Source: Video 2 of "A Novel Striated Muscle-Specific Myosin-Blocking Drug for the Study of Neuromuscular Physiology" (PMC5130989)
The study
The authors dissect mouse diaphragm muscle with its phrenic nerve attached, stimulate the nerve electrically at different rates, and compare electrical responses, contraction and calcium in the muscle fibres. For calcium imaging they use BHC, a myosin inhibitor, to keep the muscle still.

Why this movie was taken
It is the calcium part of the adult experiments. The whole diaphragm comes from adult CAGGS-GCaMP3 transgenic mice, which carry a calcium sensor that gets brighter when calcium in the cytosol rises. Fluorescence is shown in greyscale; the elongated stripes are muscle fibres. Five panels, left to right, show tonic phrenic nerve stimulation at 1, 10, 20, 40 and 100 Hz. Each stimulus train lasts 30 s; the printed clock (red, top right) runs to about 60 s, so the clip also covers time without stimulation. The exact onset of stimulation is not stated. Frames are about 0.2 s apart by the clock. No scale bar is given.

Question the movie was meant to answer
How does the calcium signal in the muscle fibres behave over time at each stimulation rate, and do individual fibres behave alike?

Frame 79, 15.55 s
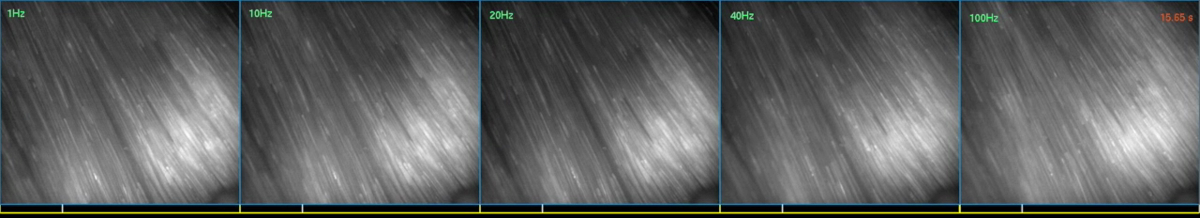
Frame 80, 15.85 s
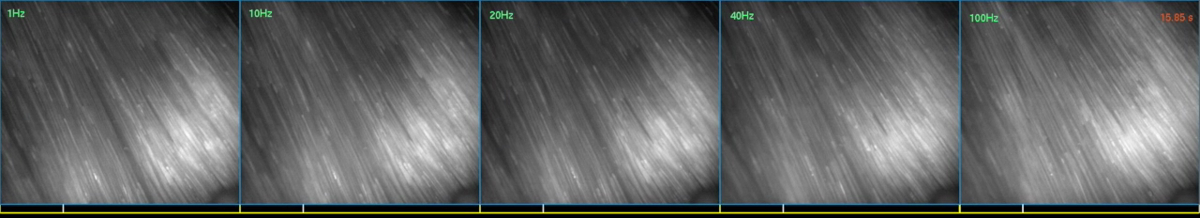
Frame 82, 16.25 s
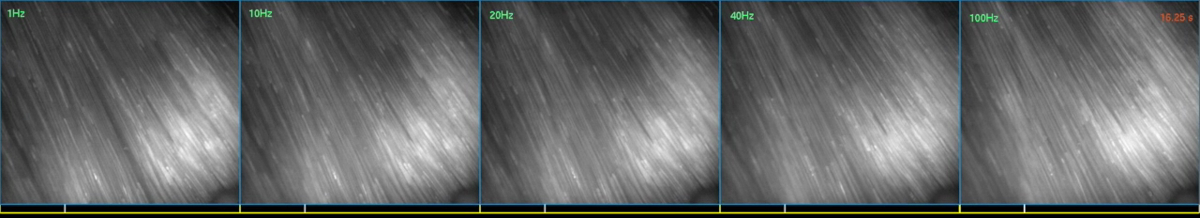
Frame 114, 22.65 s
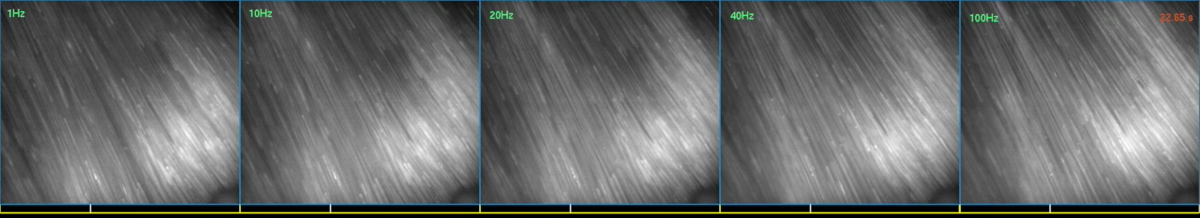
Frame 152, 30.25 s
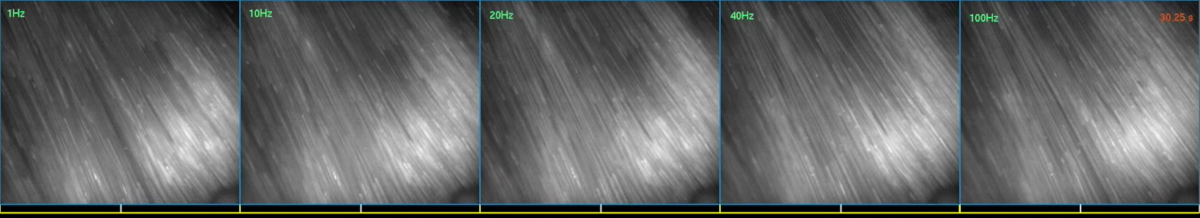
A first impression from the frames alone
A fibre strip with low resting signal responds strongly, then fails early; resting brightness may predict fatigability. Seen: the darkest strip at rest fills in almost completely when calcium rises (frames 79 to 94). It starts to reappear as a sharp dark line around frame 137 and is plain by frames 145 to 152, while adjacent brighter fibres keep much of their signal. Known: oxidative fibres are rich in mitochondria and carry more green flavin autofluorescence, and fast glycolytic fibres fatigue sooner. Inference: resting brightness in this preparation may partly track fibre type, so dim fibres would be the large-response, fatigable ones. Caveats: a dim fibre shows loss of signal with more contrast, and light from deeper fibres adds to every strip.

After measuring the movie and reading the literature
Dim muscle strip responds strongly, fails early
In one nerve-stimulated mouse diaphragm, a strip that is dim at rest lights up strongly and is among the first to lose its calcium signal, but brightness measured fibre by fibre does not predict early failure, and the paper already reports that neighbouring regions fail at different times.

First, what counts against a firm answer. Nothing here types the fibres, records their voltage or measures glow without the sensor, and only one preparation shows adult fibres. The cause of any link between brightness and fatigue is untested. Several measurements also disagree with each other.

What is seen: at 100 Hz almost the whole field brightens, then fibres lose signal at different times. The dim strip rests at 64 grey levels against about 71 beside it, rises by 53 and drops in a step about 10 s into the train; two neighbours in the same dim band step at about 7 and 12 s. In one half of its length it fills and returns close to its resting contrast. In the other half it is not dark at rest, yet becomes darker than its still-active flanks, so the loss is not merely a contrast effect.

The bright fibres do not escape. Two resting-bright stripes keep nearly all their signal at frame 137 but collapse near frame 144, and by frame 187 keep 12% and 4% against the strip's 23%. Both are nevertheless dimmer than their immediate surroundings.

Does brightness predict failure? At the scale of the field, partly: of 18 sites with abrupt steps, the first three are all in the dim half, and step time rises with resting brightness (rho 0.66, beyond all circular shifts). One detection at frame 88, in a bright region, was excluded as part of the onset. At the scale of single fibres, no: local brightness does not predict step time (p 0.54) or early retention, and half-loss times lean the other way, significantly at 40 Hz. Late in the train the dim half keeps more signal. A regional cause such as grouped fibres, thickness or lighting is as good as fibre type.

Does brightness predict response? Locally, yes. Of 23 local responders 22 are locally dim, and the relation carries between segments of the same fibres in 8 of 8 aligned tests (rho -0.29 to -0.52). My first test, which failed to find this, was misaligned. Static bright material, and a brightness-linked change seen even without stimulation, could still contribute.

The ordinary core is published. The source says some regions decline much earlier than adjacent ones, maps it, and groups failure times by proportion with fibre types. Order of loss is repeatable between 40 and 100 Hz (local rho 0.60). The nearest other opened papers support only the premises: weaker flavin glow in fast human fibres and larger calcium peaks in fast mouse fibres. What is left is a local dim-responds-more relation in one field.

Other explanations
(1) Resting brightness marks fibre type: dim = large response and early failure (about 15%). For, response half: 22 of 23 local responders are locally dim; local F0 against response rho -0.55; after aligning fibre segments on response alone, F0 in one segment still predicts response in the other, rho -0.29 to -0.52 in 8 of 8 tests. This overturns my first, misaligned test (-0.17 to +0.17). For, failure half: the field-scale results above; sites of steps are locally dim on average (p 0.005); at 40 Hz end fraction against F0 is in the opposite direction (-0.62, p 0.009) but responder time against F0 is 0.43 (p 0.09). Against: half-loss time against F0 -0.21 (p 0.52) at 100 Hz and -0.26 (p 0.63) at 40 Hz; local F0 against half-loss -0.15 (p 0.13) and -0.41 (p < 0.01), so locally dim columns fail later if anything; responders' half-loss against local F0 -0.43 (p 0.04) and against F0 -0.07. By F0 quartile, retained signal at frame 137 is 0.72, 0.87, 0.83, 0.83 (dimmest lowest, for) but at 187 is 0.31, 0.38, 0.15, 0.15 (against).
(2) Contrast illusion, a passive dark gap (about 5%). Against: upper window falls below its resting ratio.
(3) Focus, movement, bleaching or static bright material as the whole account (about 5%). A modelled blur explains at most 25% of local response variance; but change across the train with no stimulation also correlates with local F0 at -0.69 to -0.84, so a brightness-linked nuisance exists. Static non-responding bright structures could create the local dim-responds-more relation and are not excluded.

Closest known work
PMC5130989 (opened; source): nearest. Same preparation, uneven adjacent decline and failure-time groups; no resting-brightness link.
PMC10538995 (opened): human muscle sections, flavoprotein glow lower in MHC IIx than IIa and I (19% below I after exercise). Supports the optical premise; no GCaMP or fatigue.
PMC8624975 (opened): mouse IIB/IIX twitch calcium peaks 16.6 uM, IIA 12.8, I 10.1. Supports larger responses in fast fibres; no resting brightness or nerve failure.
Left as new: only that locally dim stripes give larger GCaMP3 responses in this one field. No paper joining resting GCaMP brightness to response or fatigability was found in title/abstract searches of open papers.

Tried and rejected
My earlier rejection of the local brightness-response relation is withdrawn: the segment test was misaligned (response against response 0.26; 0.77-0.87 once aligned). My earlier rejection of the step-time relation is also withdrawn as too strong, since it survives circular shifts. Global F0 against response (rho -0.53, p 0.21) is not distinguishable from spatial trend. Raw response against half-loss (0.63): strong responders lose half their signal later, which goes against large-response fibres being the fatigable ones, though deep-fibre haze may contribute. Failed scripts: a check (library argument), NaN segment split; rerun in checks.

